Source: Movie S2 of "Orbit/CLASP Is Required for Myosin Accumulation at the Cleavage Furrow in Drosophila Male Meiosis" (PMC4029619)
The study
The authors film living Drosophila primary spermatocytes going through meiosis I, with fluorescently tagged cytoskeletal proteins, to study how components of the contractile ring are assembled at the cell cortex and what this assembly needs.

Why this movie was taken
It is part of the basic description of division without knockdown or drug treatment. Spermatocytes express GFP-tubulin (microtubules) and mRFP-actin, filmed together; this file shows the mRFP-actin channel alone, in red/orange, as a single panel. Tubulin is not shown here. Brighter signal means more tagged actin; diffuse signal may include unpolymerised actin. Testes were dissected from adult flies, spread under mineral oil and imaged by fluorescence microscopy with a CCD camera. Several neighbouring cells are in view. The methods give one image every 30 s, but no clock or scale bar is visible in the frames seen, and it is unsure whether each movie frame is one time point.

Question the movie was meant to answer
Where is actin in the spermatocytes during meiosis I, and does its distribution change over time?

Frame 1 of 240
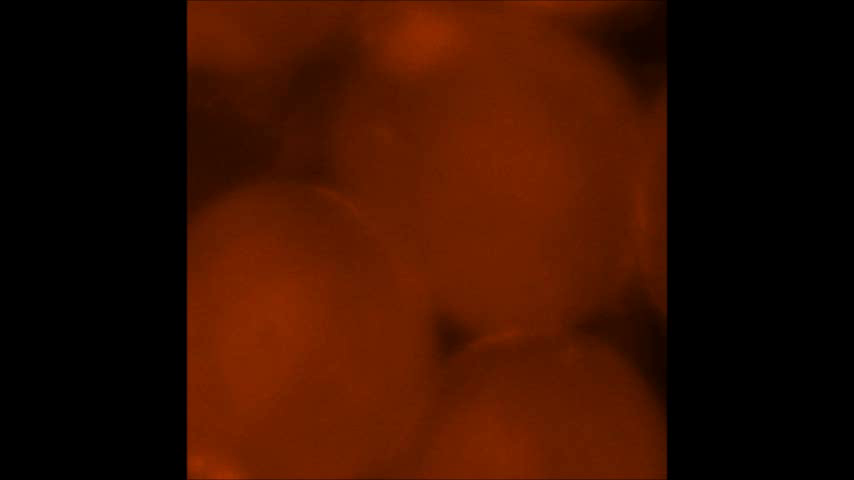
These Drosophila primary spermatocytes are large, rounded cells that divide in meiosis I by building an actomyosin ring beneath the membrane at the cell equator. In animal cells generally, spindle microtubules, especially those of the central spindle and those reaching the equatorial cortex, direct local Rho activation. Rho then turns on formin-driven actin polymerisation and myosin II, so the ring assembles and pulls the membrane inward. The mRFP-actin reporter lets us ask whether actin sits evenly around the cortex or gathers at the future furrow, and when. Tubulin is not shown here, but the companion Movie S1 shows GFP-tubulin in these same cells and fixes their spindle stage.

At present no cell has visibly begun to cleave: the spermatocytes keep smooth, convex outlines with no indentation and no equatorial band of actin. Most of the tagged actin is diffuse through the cytoplasm, probably including a large unpolymerised pool. In the central and lower-left cells it is brightest in an oval interior region, which in Movie S1 lies between the two poles of an already bipolar spindle. Soluble actin therefore probably fills the spindle interior, although extra cell thickness there may add to the signal. Thin, faint actin lines mark short stretches of cell margin, mainly where neighbours meet, consistent with a weak cortical layer, but two apposed cortices could also add their signals there. These two cells are therefore in prometaphase or metaphase of meiosis I, before furrowing.

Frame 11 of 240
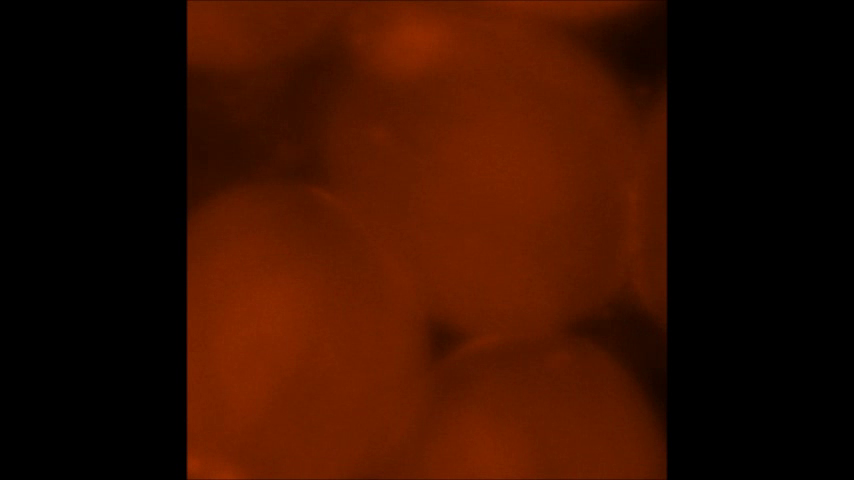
The spermatocytes have not started to furrow. Their outlines stay rounded, and no cell gathers actin into an equatorial band. Actin at the margins remains in the same short, thin stretches, chiefly where neighbours touch, and these lines neither lengthen nor brighten consistently. The cells shift slightly together, which suggests drift of the preparation rather than cortical contraction. So the weak cortical actin looks stable over this interval, with no sign yet of the local, Rho-driven assembly expected at a future furrow.

The large lower-left cell keeps its actin-rich oval, the region that lies between its spindle poles in Movie S1. The oval's contrast with the surrounding cytoplasm does not change. Its edge looks softer than at the start only because the first frames are coarsely compressed, so this is not remodelling of the spindle region, and the cell shows no meiotic progression yet.

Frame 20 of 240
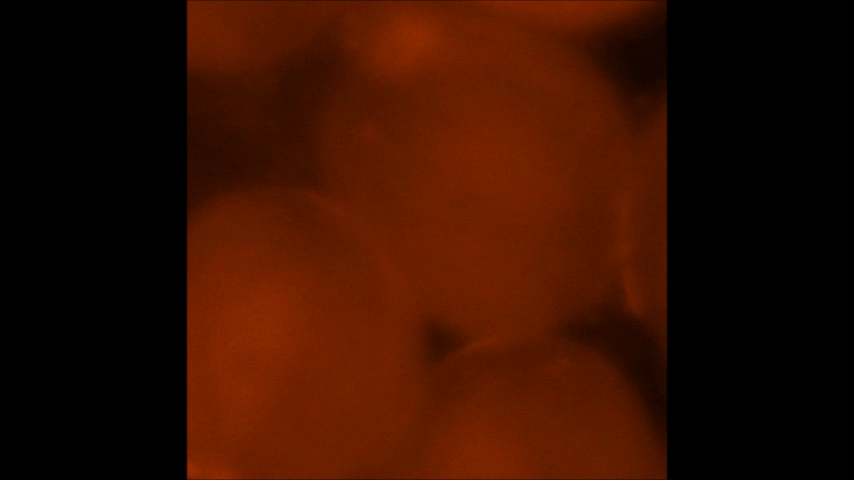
The spermatocytes are still before furrowing: every outline in view stays convex, and no actin band forms across a cell's middle. The clearest change is at the edge of the right-hand cell, where the thin actin line can now be followed further down, past its contact with the large central cell and onto the membrane facing the open gap. Because that stretch has no touching neighbour, the line there probably reports this cell's own cortical actin, which weakens the idea that such lines are only two apposed cortices adding together.

New filament assembly could lengthen the line, but the central and right-hand cells also shift slightly together, so the cortex may simply have come into better focus. The faint line between the lower-left and central cells also spreads along more of their contact without brightening. The lower-left cell's interior stays diffusely bright with no further clear change, so it gives no added support for meiotic progression.

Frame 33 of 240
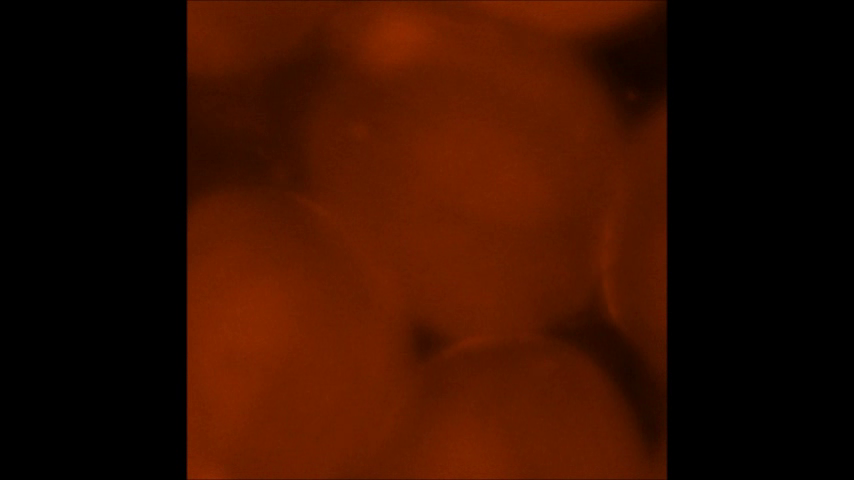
The large central spermatocyte holds a steady spindle while its cortex stays quiet. Its broad actin-rich zone becomes crisper, an elongated region lying obliquely mid-cell and set off from a slightly dimmer periphery. Movie S1 places this zone between the poles of a spindle that was already bipolar at the start, with fibres still running from the poles to the middle, so the spindle is neither forming now nor in anaphase. In these spermatocytes, several layers of membrane derived from the endoplasmic reticulum surround the spindle from metaphase on [PMC8870657]. Soluble actin probably collects inside because organelles are kept out, though that cause is a guess. The zone and the pole-to-pole distance grow only slightly, and a change in spindle tilt could account for that.

The right-hand cell keeps its thin actin line on both the contact with the central cell and the membrane facing the gap. The line stays with that cell's margin as the whole group drifts, supporting a persistent cortical layer; it looks somewhat crisper, but this does not establish new polymerisation. The gap beside this cell narrows slightly, probably because the cells shift passively. No outline indents and no equatorial actin band appears, so ring assembly remains undetected.

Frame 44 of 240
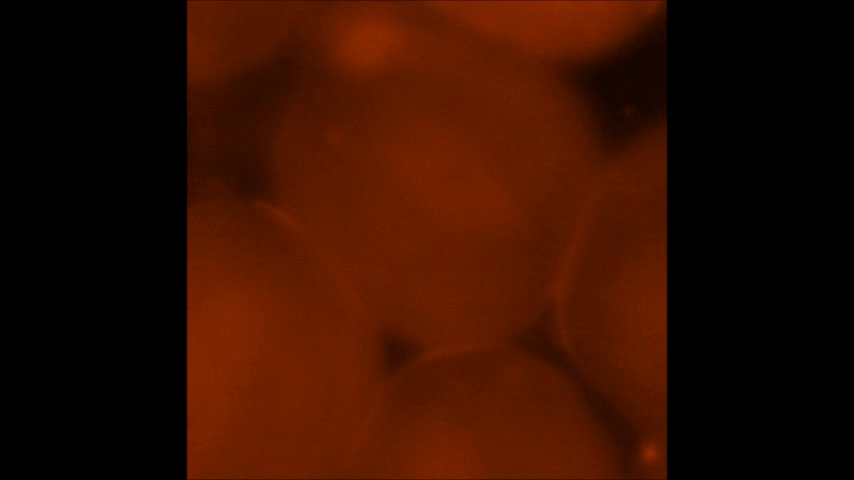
The central spermatocyte keeps its oblique, elongated zone of diffuse actin signal throughout the interval, and the zone travels with the cell as the group drifts. That persistence makes momentary focus flicker a less likely cause and fits soluble actin filling the interior of the spindle, whose poles flank the zone in Movie S1. The zone neither lengthens clearly nor divides, and the cell itself stays rounded, so nothing indicates anaphase elongation in this cell.

The cells pack more closely: the right-hand cell moves inward further than its lower neighbour, gradually narrowing the gap between them. Both facing membranes stay smooth and convex, which suits passive settling better than active contraction. The right-hand cell's actin line follows its margin without steady brightening, while the lower-left cell's line becomes traceable further along its contact with the central cell, perhaps through better focus. Cortical actin therefore remains thin, with no equatorial enrichment or furrow in any cell.

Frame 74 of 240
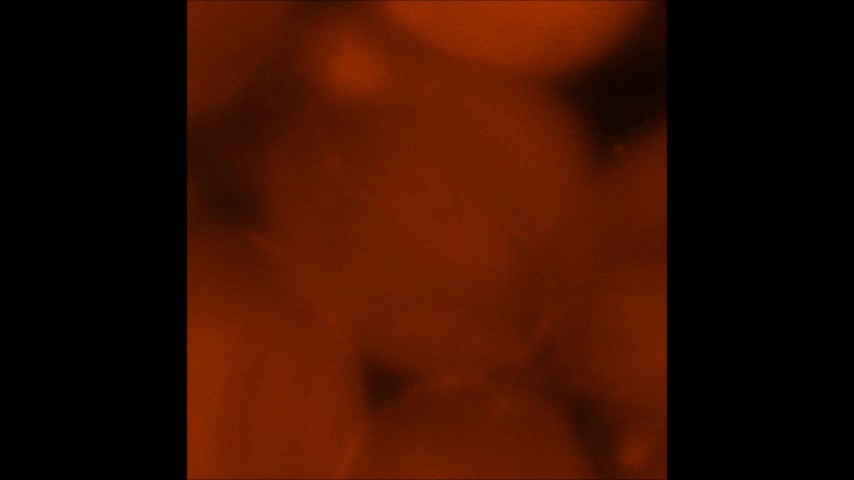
The lower-left spermatocyte enters anaphase and reorganises its interior. Its diffuse actin signal becomes divided by dimmer streaks running along an elongated brighter core, first hinted at midway through the interval and distinct by its end. In Movie S1 the spindle fibres at this cell's upper pole draw in to short tufts over the same period, and long microtubule bundles appear exactly where the dim streaks lie. Mitochondria are known to line up along spindle microtubules in these cells, outside membrane layers that wrap the spindle [PMC8870657]. The streaks are therefore probably microtubule bundles with their organelles, which leave less room for soluble actin.

The central cell is not yet at this stage: its spindle keeps its length while turning by about ten degrees as the cells pack together. A short actin line also appears late along the lower-left cell's contact with the lower cell, beside the streaked region. It could be early local cortical assembly, but the margin does not clearly indent, so it is not yet a contractile ring. Meanwhile the right-hand cell's line gradually fades and the central cell's oblique zone grows less distinct. With some margins sharpening as others blur, a shifting focal plane is more likely than actin disassembly. No cell is visibly cleaving.

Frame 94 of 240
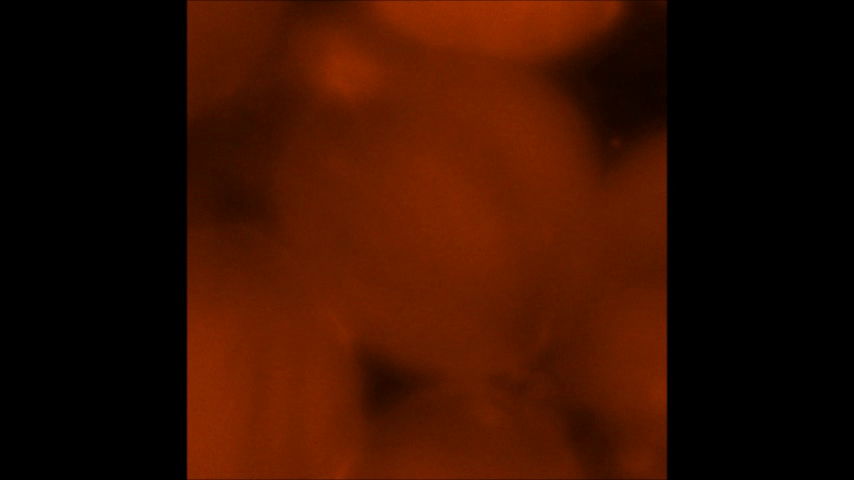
The lower-left spermatocyte is now in anaphase and keeps its spindle-like internal order. The dim streaks through its diffuse actin persist and become straighter and more nearly parallel by the end. In Movie S1 they coincide with parallel microtubule bundles spanning the middle of the cell beyond the short tuft left at the upper pole, as expected of a central spindle between separating chromosomes. Their persistence makes a passing focus artefact unlikely. The central cell lags: its pole-to-pole distance stays constant through nearly the whole interval, so it is still before anaphase elongation.

The lower-left cortex shows no matching build-up. The short actin line against the lower cell dims and can be followed over less of the contact, so it gives no support to my suggestion of early ring assembly. The lines on the cell's upper margin and on the lower cell's top edge also fade, while a short stretch beside the gap remains. Meanwhile the central cell's oblique zone becomes clearer again, and its spindle is intact in Movie S1, so its earlier fading was a focus change rather than spindle breakdown. No margin visibly furrows, and no equatorial actin band appears.

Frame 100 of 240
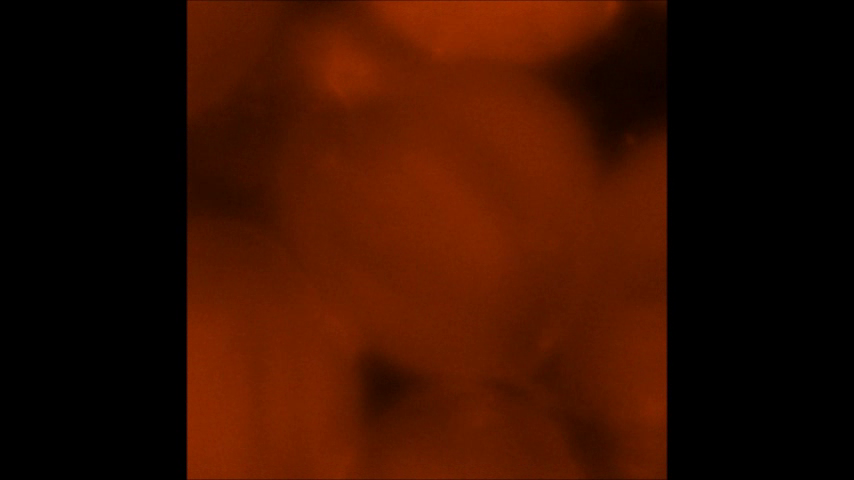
The central spermatocyte begins anaphase elongation. After a long plateau its pole-to-pole distance in Movie S1 starts to rise, by about 7% in this interval, and the actin-rich zone between the poles lengthens by about a tenth. The zone is also bordered more clearly on the upper-right side by a dimmer curved band, with brighter cytoplasm beyond. Microtubule bundles run along that side, so the band is probably bundles with their membranes and mitochondria, leaving less soluble actin, as in the lower-left cell's streaks. The zone does not split, but it need not: soluble actin can fill the space between separating chromosomes.

The cortex shows no matching change. A short, faint actin line persists where the central and right-hand cells meet above the gap, without growing into a band. The lower-left cell keeps its streaks and its line against the lower cell until the last step, when the streaks soften and the line is lost. Small bright points appear on the top cell's edge at the same moment, so a focal shift is likelier than simultaneous actin loss and assembly in separate cells. No outline indents, and no contractile ring is detectable.

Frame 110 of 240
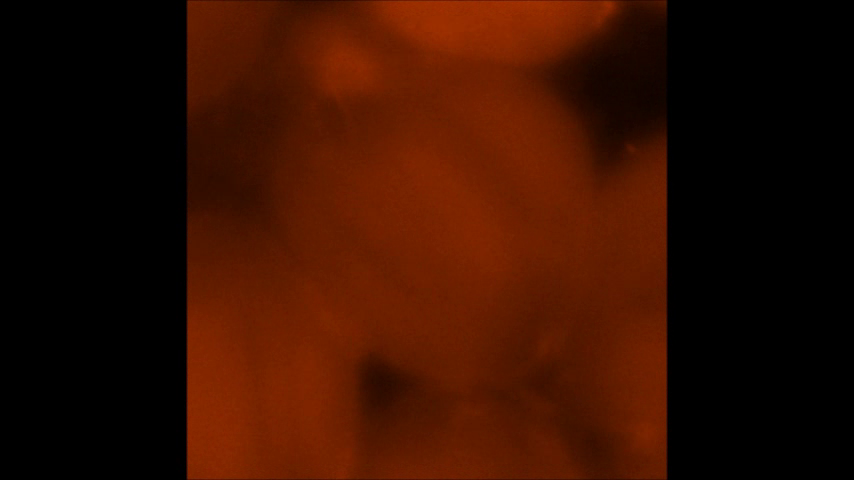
The central spermatocyte continues anaphase elongation. Its oblique, actin-rich zone lengthens by about a further tenth, in step with spindle poles that move apart by about 5% in Movie S1. The dim curved band on the zone's upper-right side becomes clearer, and a fainter one can be made out on the lower-left side. These paired bands follow microtubule bundles that flank the spindle interior; organelles lined up with the bundles probably help exclude soluble actin. The cell's outline stays rounded, so its spindle is lengthening before its surface changes.

Since the zone marks the spindle axis, a ring should form midway along it, on the flanks of the cell. The faint actin line against the lower-left cell lies near one such flank but does not strengthen, and the opposite flank shows no enrichment. The line against the right-hand cell, nearer one end of the zone, sharpens midway and then blurs again. Fine actin detail also emerges at the upper-left margin and on neighbouring cells' edges, so changing focus probably explains much of this. No furrow or ring is detectable.

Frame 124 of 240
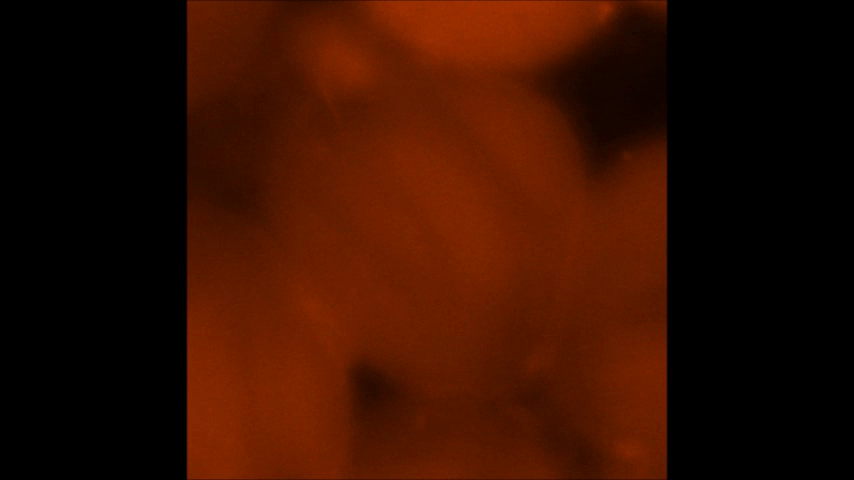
The central spermatocyte's anaphase spindle keeps lengthening and gains finer lengthwise order while its cortex stays uncommitted. The actin-rich zone and the pole-to-pole distance in Movie S1 each grow by about 5%. The dim band on the upper-right side of the zone becomes better defined, and by the end a narrow dim streak also runs lengthwise within the zone, leaving brighter strips on either side. Microtubule bundles lie both beside and within the zone in this cell, so the streak probably marks an interior bundle, with any membranes along it. In these spermatocytes the central spindle is known to combine peripheral bundles with interior ones inside the fenestrated nuclear envelope [PMC8870657].

Actin against the lower-left cell, near one equatorial flank, becomes slightly more visible late on. The opposite flank, facing the open gap, stays smooth, convex and without enrichment, so this is not evidence of a ring. A thin line also reappears against the right-hand cell while the lower cell's upper edge blurs, and the group drifts together, so focus and movement probably explain these margin changes. No cell is furrowing.

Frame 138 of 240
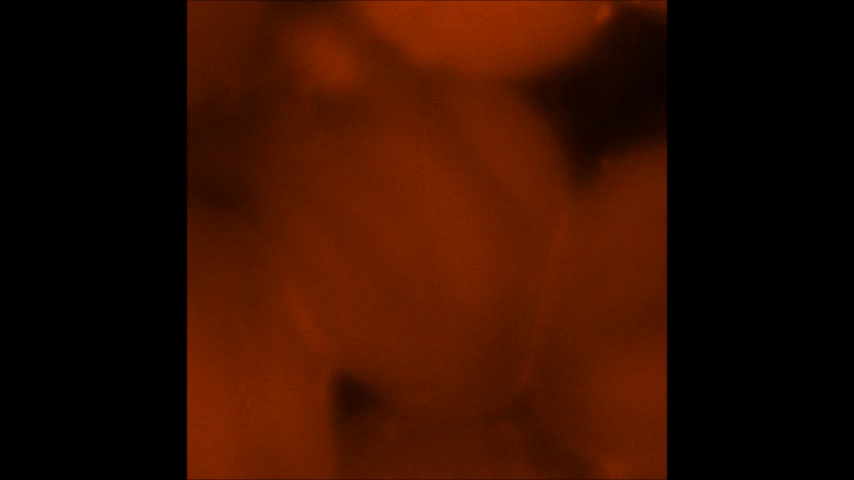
The central spermatocyte is in anaphase, but its surface has not yet responded. Its spindle lengthens only slightly in this interval, and its free flank, beside the equator and facing the upper-right gap, stays convex. The adjacent dim band sharpens and can be followed further lengthwise, along microtubule bundles that run beneath this flank in Movie S1. Such bundles are known to contact the cortex in anaphase and to help promote the furrow [PMC8870657]. The streak I described within the zone blurs, probably through focus.

Cortical actin becomes easier to see at two contacts. The line against the right-hand cell becomes traceable along most of their border, and a short stretch against the lower-left cell, at the other equatorial flank, grows crisper. The second is where a ring might begin, but the first lies nearer a spindle end and sharpens too, so better focus is as likely as new polymerisation. The free flank gains no actin band and does not indent, so no ring is established.

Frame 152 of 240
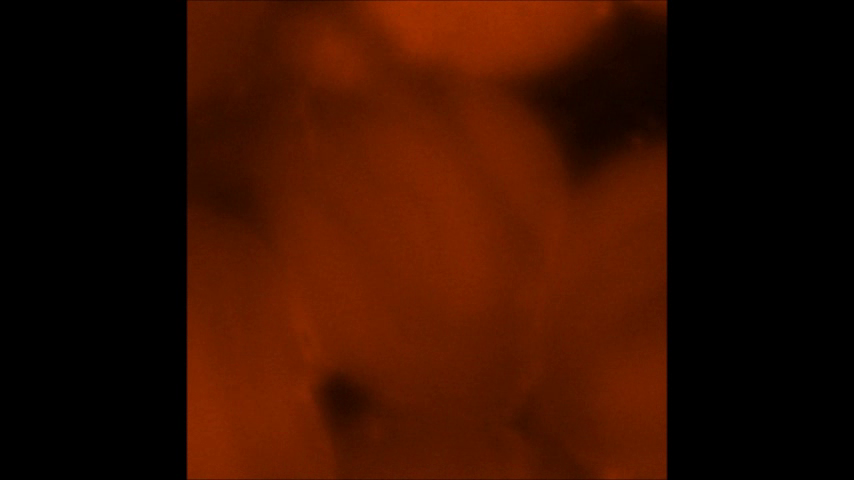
The lower-left spermatocyte is probably beginning to flatten at its equator. Its flank gradually loses its bulge beside the small gap below and becomes a straighter slope, most clearly in the second half of the interval. Movie S1 shows dense central-spindle bundles in this cell, so it is at a stage when furrowing is due. The central cell pressing on its neighbour would also straighten the border, however, and no margin is clearly indented. Actin stays along the contact between the two cells as a short, slightly uneven stretch that comes to lie closer to the gap without clearly brightening; either cortex could supply it.

The central cell's spindle lengthens further, with its poles about 8% farther apart, while its actin-rich zone no longer grows with it. Its free flank is still rounded, and the dim band beneath becomes broader and more curved. The actin line against the right-hand cell fades as a faint one appears at the central cell's upper-left margin, which fits a tilt or focus shift better than coordinated cortical remodelling. No contractile ring is established.

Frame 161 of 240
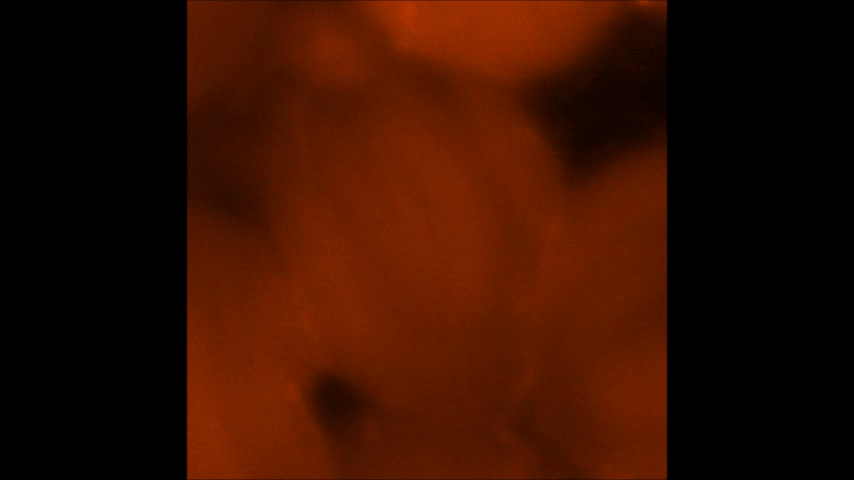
The lower-left spermatocyte gains a small actin point on its margin at the tip of the lower gap, next to the flank that has just straightened. It is weak but stays at the tip across successive images. This cell already has a well-developed central spindle in Movie S1, so the point may be the first filaments of a furrow, although the gap's tip has moved little so far.

The contact between this cell and the central one changes differently. The narrow space above their border gradually extends as a wedge, and actin on the remaining contact dims from a short, uneven stretch to a faint trace, so that line is not a maturing ring. Cells rolling or settling against each other, with some focus change, explain it better.

The central cell continues anaphase, its poles still moving slowly apart, and its free flank changes from convex toward straight, as expected before furrowing. Actin against the right-hand cell becomes traceable midway and then mostly fades, while bright points return on the top cell's edge. Such brief, scattered changes fit a shifting focal plane better than coordinated actin turnover. No equatorial enrichment of the central cell is established.

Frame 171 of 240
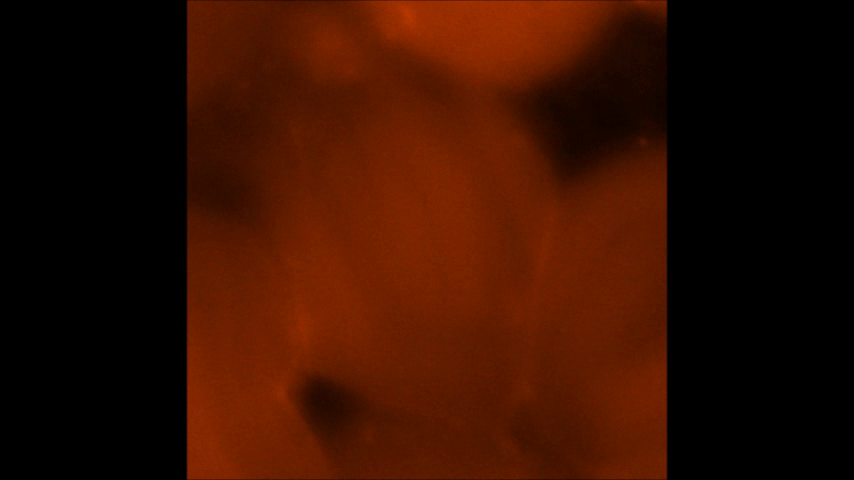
The lower-left spermatocyte is probably starting to furrow. The small actin point at the tip of the lower gap persists, brightens slightly and moves into the cell, and the tip follows. Both travel more than twice as far as the border between the central and right-hand cells, so group drift does not explain it. Local filament assembly with myosin contraction would do this; the signal does not show whether the filaments are new or gathered.

Actin also becomes more concentrated on the contact between the lower-left and central cells, at one equatorial flank of the central cell. The faint trace there stays weak for most of the interval, then stands out at the end as a short, thicker patch just above the gap. The rise is sudden and either cell's cortex could supply it, so a focus change remains likely until the patch persists. The wedge above that contact blurs and retreats, so the loss of contact I described does not continue, and was probably settling or focus.

The line against the right-hand cell also becomes crisper by the end, nearer a spindle end. The central cell's free flank is straight but has no actin band, so no ring is established there.

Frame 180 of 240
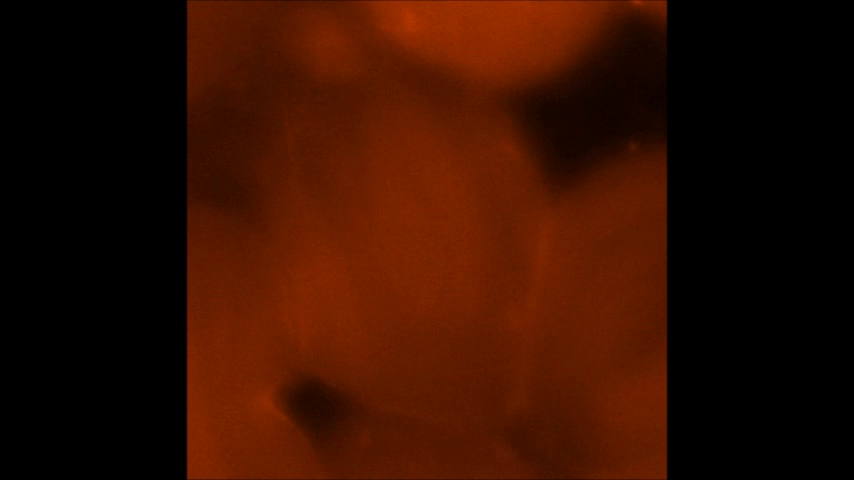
The lower-left spermatocyte's furrow advances. Its margin beside the lower gap becomes hollowed, and the actin point there brightens and stays just ahead of the gap's blunt tip as it moves inward. The advance is several times larger than the drift of the border between the central and right-hand cells. The tip lies on this cell's own surface between its contacts with two neighbours, so myosin-driven ingression explains it better than a passively rounding junction.

The actin patch between the lower-left and central cells does not mature in the same way. It persists briefly, then drops abruptly to a faint trace midway through the interval and stays weak. As the cell group shifts at that same step, the patch probably left the focal plane, although filament loss is possible.

The central cell's anaphase spindle has almost reached its full length. Its free flank straightens further and shows a faint actin point near the equator toward the end, still too brief to count as a ring. Its border with the right-hand cell keeps a thin actin line. No complete ring is established.

